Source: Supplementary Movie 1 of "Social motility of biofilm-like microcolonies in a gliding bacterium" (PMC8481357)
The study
The authors grow F. johnsoniae, a rod-shaped soil bacterium without flagella or pili whose single cells glide on surfaces, in small water-based drops under fluorinated oil on patterned glass. They film wild-type and mutant strains and study how the cells grow and behave on the surface over a day.

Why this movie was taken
It is the wild-type reference; mutant strains were filmed in the same way for comparison. A 2 µl drop was inoculated at time 0 with about 10^7 CFU/ml and kept at room temperature. Bright-field time lapse, 6× magnification, one image every 5 min, from 6 to 24 h after inoculation (1 s of video = 50 min). There is no stain or fluorescent marker. Single panel, no printed clock or scale bar; the round drop is about 2 mm across, with oil outside it. The authors left the drop's edge out of their measurements because of image artefacts. The paper does not explain the dark round area near the centre.

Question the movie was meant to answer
How does the distribution of wild-type bacteria in the drop change, if at all, between 6 and 24 h?

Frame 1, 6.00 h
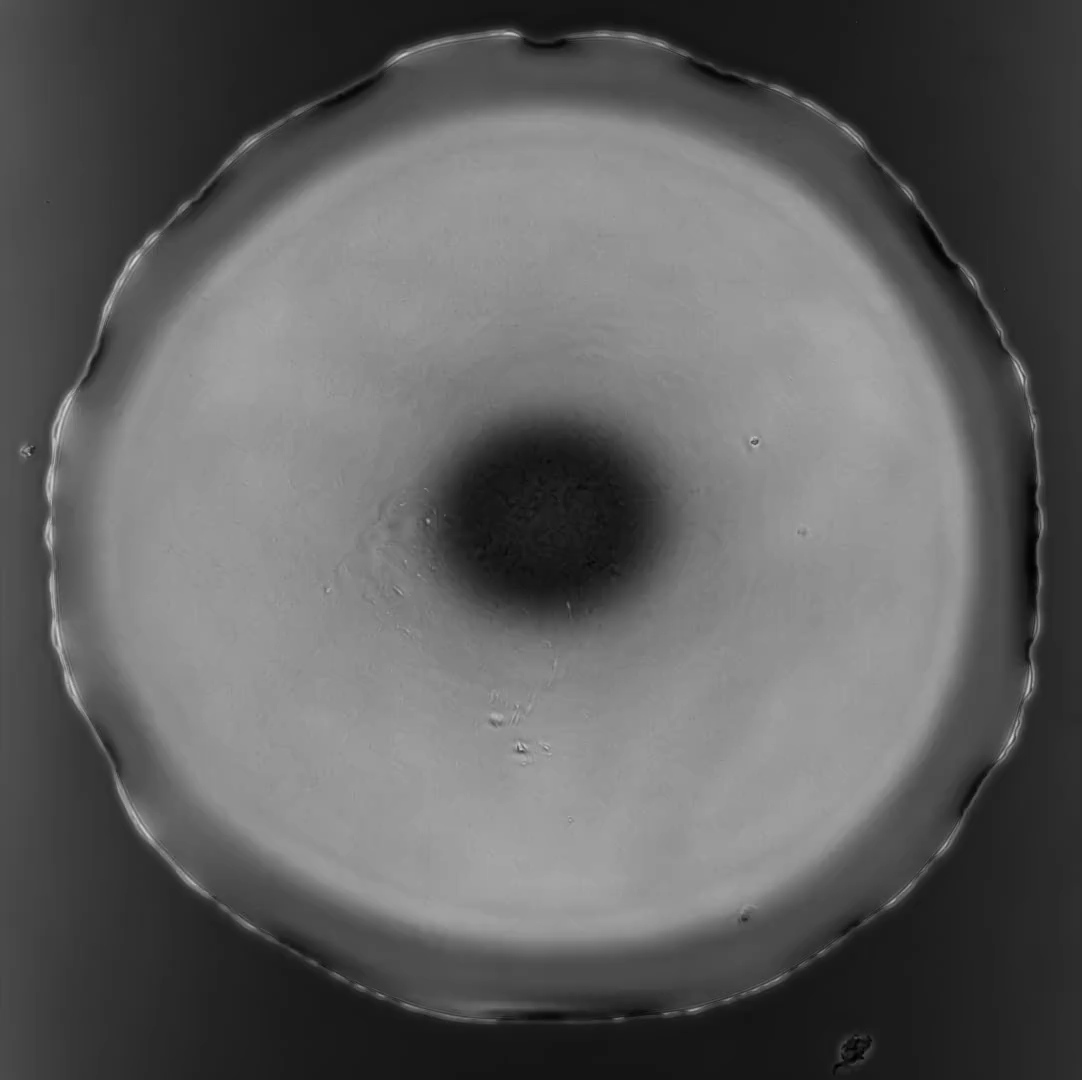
The system is a closed population of wild-type *Flavobacterium johnsoniae*, seeded at roughly 20,000 cells in a 2 µl drop. Fluorinated oil limits evaporation and generally lets oxygen through, which this aerobic bacterium needs, while nutrients are finite. From other work, each rod glides using motors in its envelope, powered by the proton gradient, which drive the adhesin SprB along a looping track on the cell surface (PMC8986121). Where SprB grips the glass, the cell body moves forward. The type IX secretion system exports SprB, so secretion, adhesion and motility are linked. Cells can therefore divide, attach, glide, detach or stick to one another, and the film asks which distribution results over 18 h, as the reference for mutants.

At 6 h the population is probably finely dispersed rather than scarce: the inoculum alone averages one cell per 160 µm² or so of drop floor, and growth should have added more. Most of the drop looks smooth because single rods are barely resolvable at this magnification. The exceptions are small refractile specks and short strands beside and below the centre, which could be early cell clusters, or debris carried in with the inoculum; growth or movement will help tell these apart. A drop of the non-gliding gldD strain shows the same dark central disc and shaded rim, so I read both as optical, not as dense bacteria.

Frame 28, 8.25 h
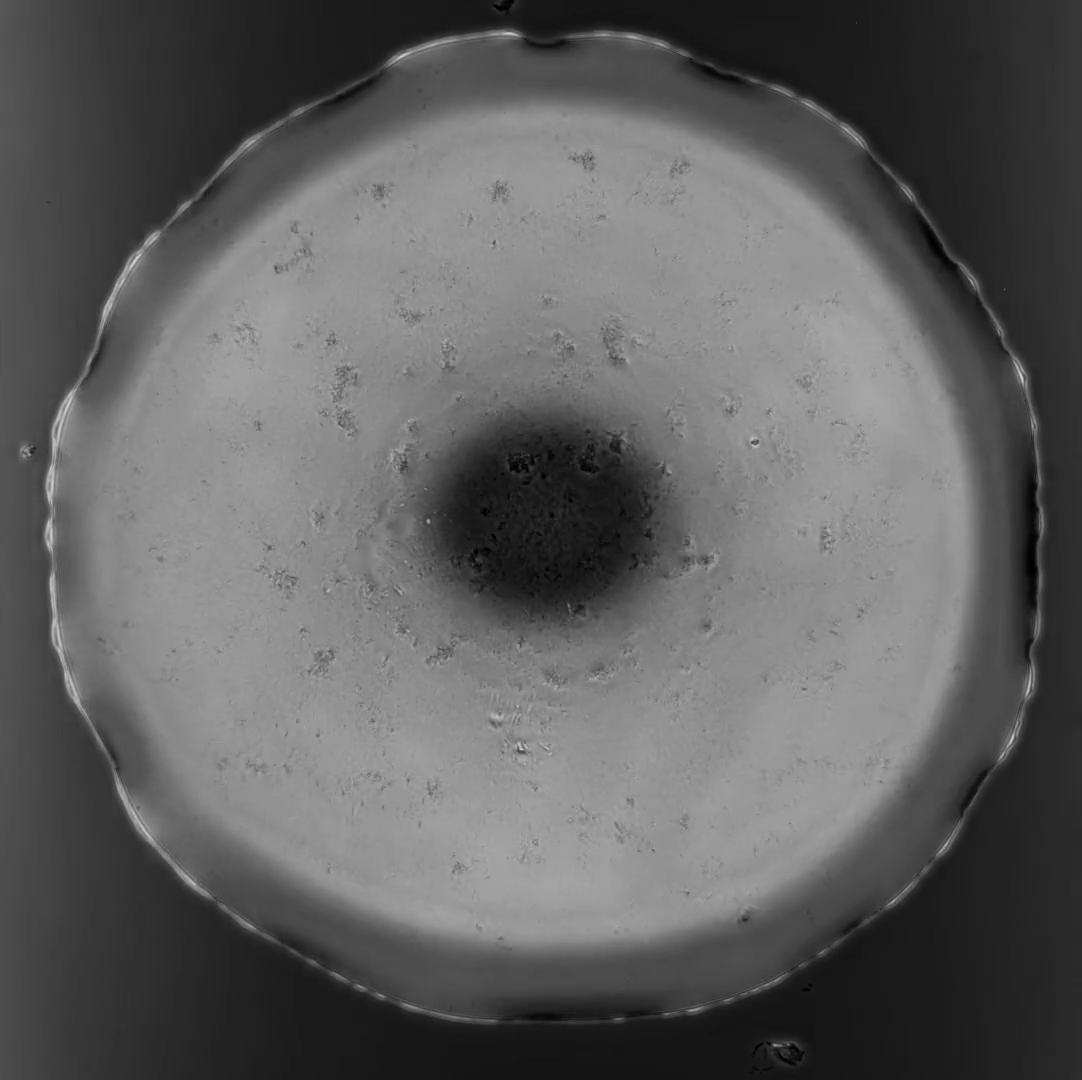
The bacteria have gone from dispersed to clustered. The first loose patches appear by 6.5-7 h, shift, and some come apart again; from about 7.25 h discrete aggregates arise across the whole drop floor, and several of these stay put while becoming larger and denser. The largest are now tens of micrometres wide, enough for many rods. Division at room temperature probably takes an hour or more, so growth alone is unlikely to build them this quickly. In the authors' close-up of another wild-type drop at 7 h, a crowded lawn of rods is arranged radially around several foci, so cells already present are probably gliding into contact and sticking. A drop of the gldD mutant, which cannot glide, forms no such aggregates. Such mutants also lose type IX secretion, so motility and secreted adhesins cannot be separated. SprB need not supply the cohesion, since an sprB deletion still makes robust static biofilm (PMC8444969). The near-simultaneous onset suggests sufficient density or a shared physiological state, but a specific signal is not shown.

The specks below the centre barely changed, so they are probably debris or glass marks rather than early clusters. Aggregates are visible within the unchanged dark disc, supporting an optical origin.

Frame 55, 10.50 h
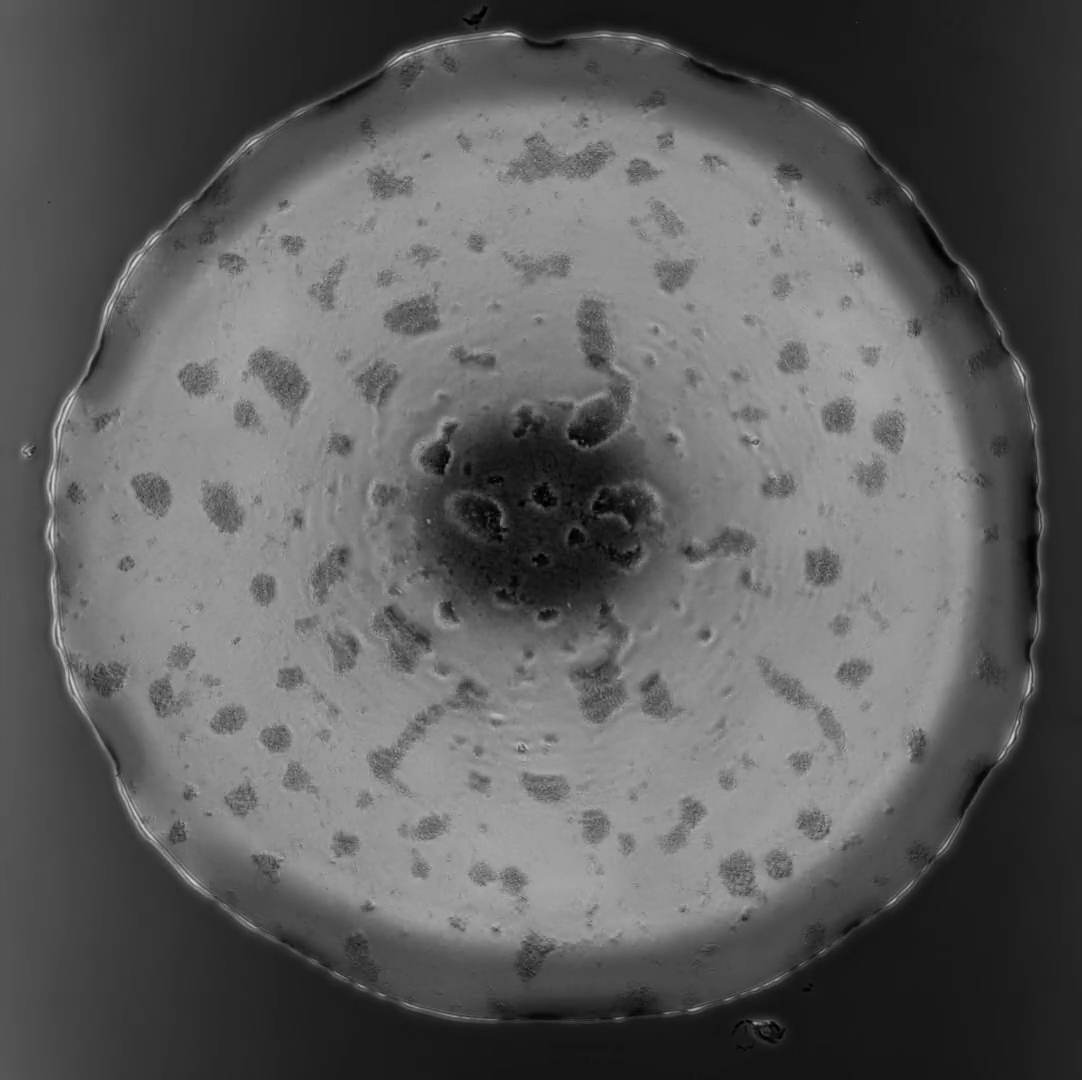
The bacteria are now drawing together into cohesive, compact colonies. Up to about 9.3 h, loose clusters multiply and enlarge across the drop floor; afterwards neighbours increasingly link into irregular chains and merge. Left of centre, a curved chain at 9.75 h shortens by 10.5 h into a dense oval with a separate rounded patch, while other bridges persist. Many colonies are now roughly 50-130 µm wide with smoother outlines, and the ground between them has lost much of its fine grain, so recruitment of dispersed cells probably feeds them alongside division.

This shape change implies that cells remain mobile after joining. Gliding against the glass and one another could pull strands inward, while cell-cell adhesion keeps rods from escaping; passive cohesion or drift within the drop could also contribute. Colonies also appear in the shaded rim, so aggregation is drop-wide, though measurements there are unreliable.

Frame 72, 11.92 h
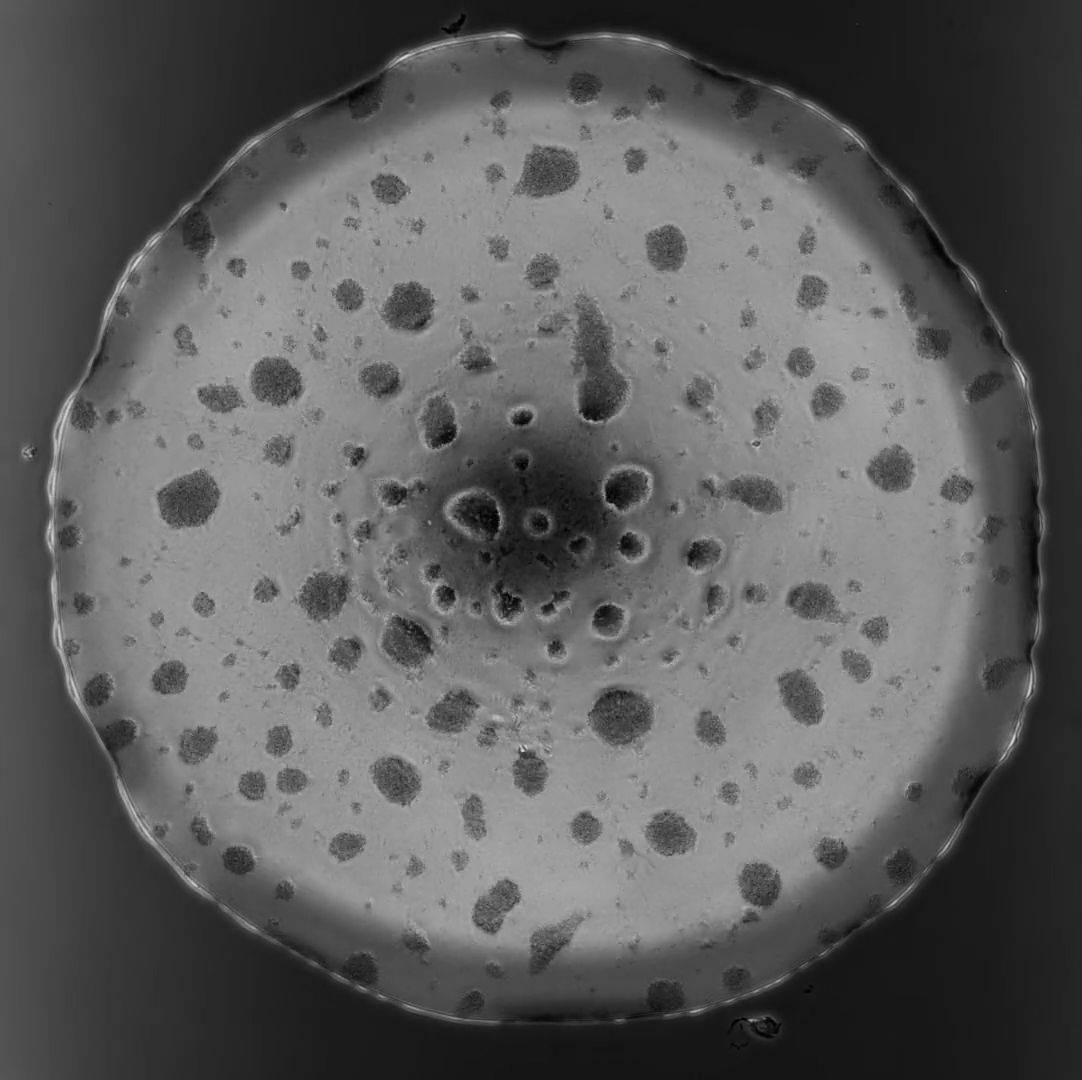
The colonies are now fusing and rounding up. Left of the dark disc, two separate ovals approach each other and touch by about 10.9 h, then relax from an elongated mass into one nearly round colony roughly 120 µm wide. Below the disc, two ragged masses do the same. The chain beside them breaks near its middle around 11 h, each half joining a neighbouring aggregate, while a chain farther right shortens into an oval. The number of larger colonies does not fall, staying near 45 in the part of the drop that can be measured, because loose patches condense into new ones as others merge.

Because the left pair moved toward each other, uniform drift cannot explain the fusion; whole colonies probably crawl or are hauled together by gliding cells. In a wild-type drop treated with CCCP, which collapses the proton gradient and stops gliding (PMC8986121), touching colonies stay in an unrounded chain for hours and do not move. Rounding therefore probably needs energy, although it resembles coalescing liquid drops: cell-cell adhesion acts as an effective surface tension, and motility lets rods rearrange. Division alone would not shorten chains. Small clusters still dot the gaps, so recruitment is incomplete, and a tailed colony above the disc has not yet rounded.

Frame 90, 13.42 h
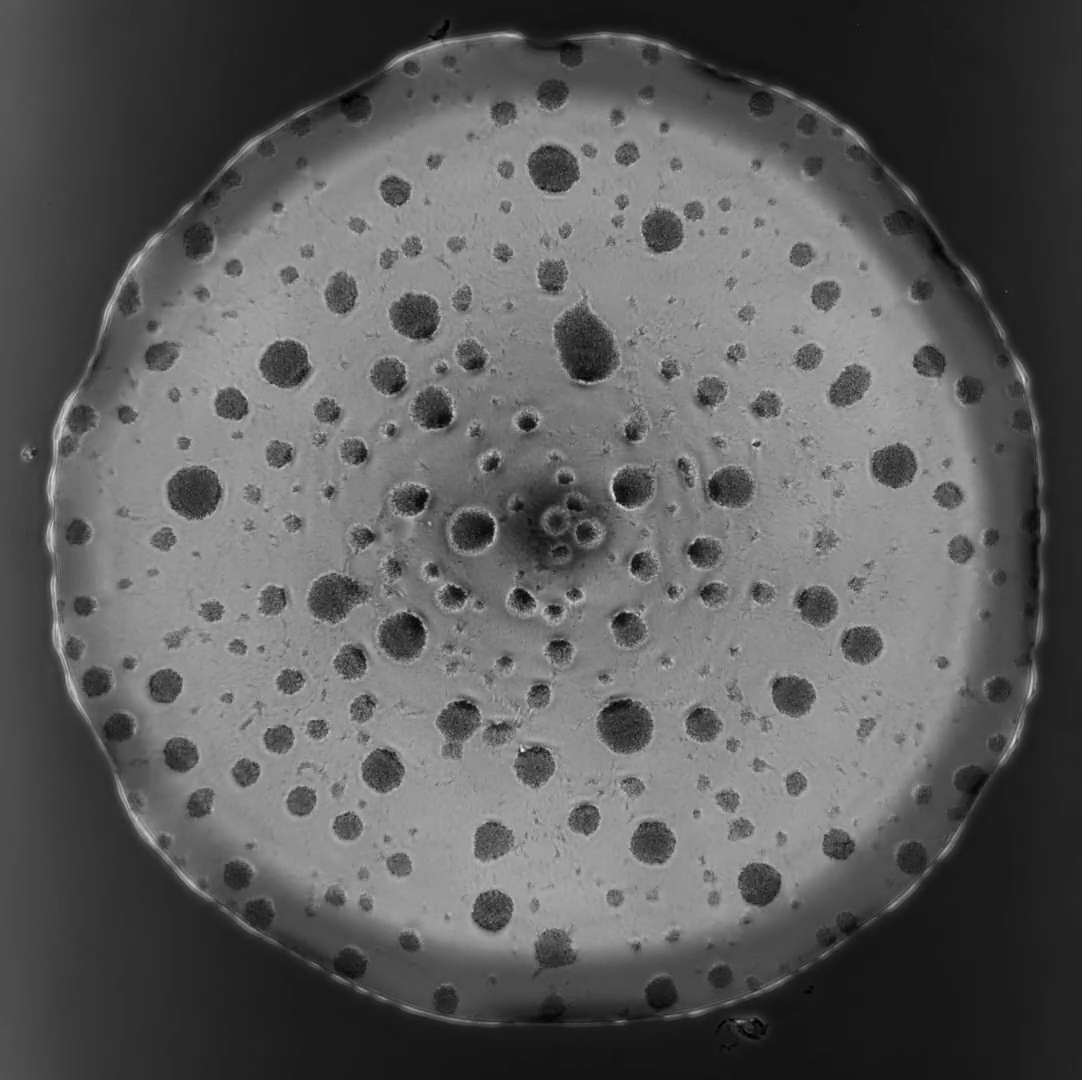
The colonies are now tightening into compact, nearly round bodies. The tailed colony above the disc draws in from both ends, leaving a thick teardrop with a short tip. Just right of the disc, a comet-shaped colony also rounds up. Absorption of small neighbours is quick: the colony left of the disc is lopsided at 12.17 h and round by 12.42 h, while one below and left of it grows a bump, smooths, then gains another. Rods inside therefore still rearrange, consistent with motility working against cell-cell adhesion.

The larger colonies become darker while their footprint shrinks by a median of about 8%. If division continues, cells are probably packing closer or piling upward into mounds, which this view cannot confirm.

The number of larger colonies holds steady. Loose patches have condensed into many small round colonies, and four gather inside the disc without fusing so far. Consolidation within colonies outpaces merging between them, probably because whole colonies move slowly, about 0.2 µm/min relative to their neighbours. The gaps have not been cleared of cells: fine grain and small clusters there increase again, so recruits remain available.

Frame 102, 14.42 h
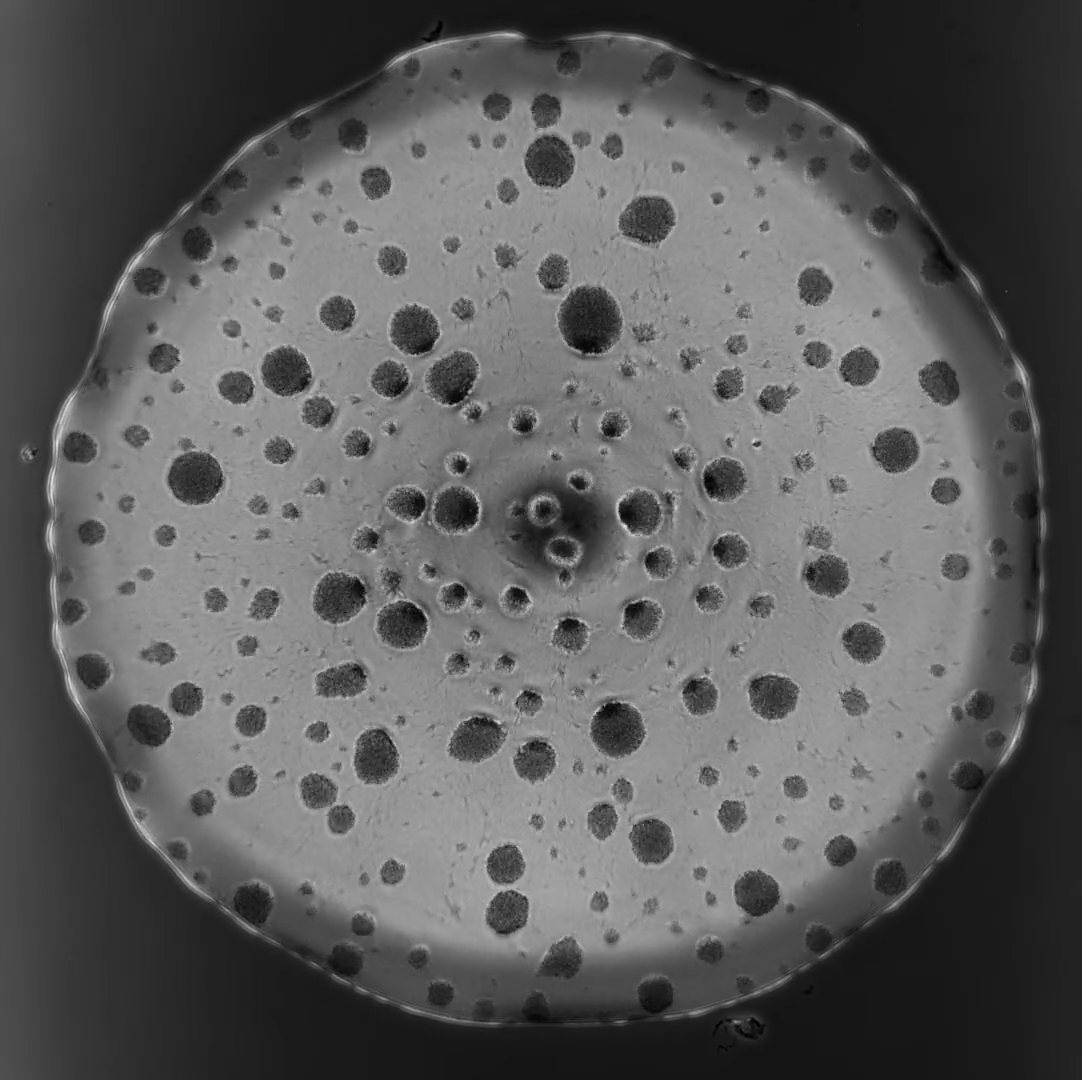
Whole colonies are travelling and fusing, so the population begins to coarsen. The four inside the disc become three by about 13.75 h and two by 14.4 h. Above and left of the disc, two colonies still apart at 14.08 h are touching at 14.25 h and form one egg-shaped body by 14.42 h. Joining therefore takes minutes, whereas the large teardrop needed most of the hour to withdraw its tip and become round, as expected if bigger bodies must rearrange more rods.

Neighbours shift tens of micrometres in different directions, which uniform drift cannot produce. Their typical net speed has more than doubled, to about 0.5 µm/min, with the fastest near 0.9. That is far slower than single cells, which glide on glass at about 1.7 µm/s (PMC8986121). In other work, these colonies move using cells at their base, attached to the surface by one pole (PMC10936215). Probably those rods pull in conflicting directions that nearly cancel, leaving a slow crawl that brings colonies into contact by chance. Colonies in a CCCP-treated drop hardly move, which argues against local flow as the main cause. Fine streaks between colonies may be remaining cells or small rafts, still available for recruitment.

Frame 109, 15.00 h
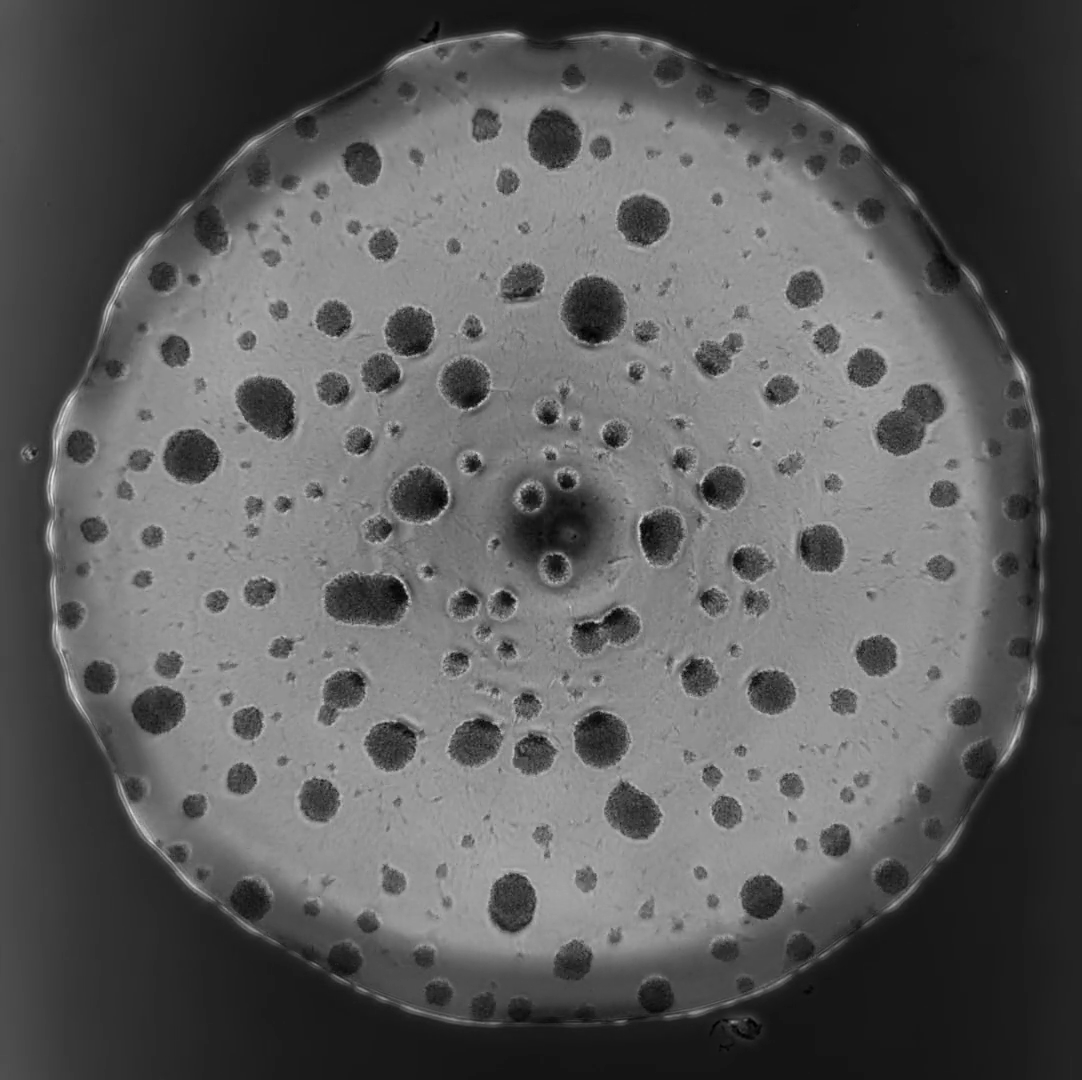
The population is still coarsening, and large colonies now fuse with each other as readily as small ones. Left of the disc, a pair touches by 14.50 h, forms a teardrop by 14.67 h and is nearly round by 15.00 h. Below it, two colonies each about 100 µm wide meet at about 14.8 h; their neck fills within minutes, leaving a blunt capsule that has yet to round. Neck-filling ahead of whole-body rounding fits the liquid-like picture, since rounding moves rods over longer distances. Other new pairs, near the right rim and below the disc, still have pinched waists.

Both the fused body left of the disc and the capsule cover roughly a tenth less ground than their parents, while unfused colonies keep their footprint. Rods may therefore pile upward or pack closer on fusing, but the difference is small and side views are lacking.

Two colonies inside the disc instead drift tens of micrometres apart, so proximity does not guarantee fusion. This favours wandering and chance contact over steady attraction, though local flow remains possible.

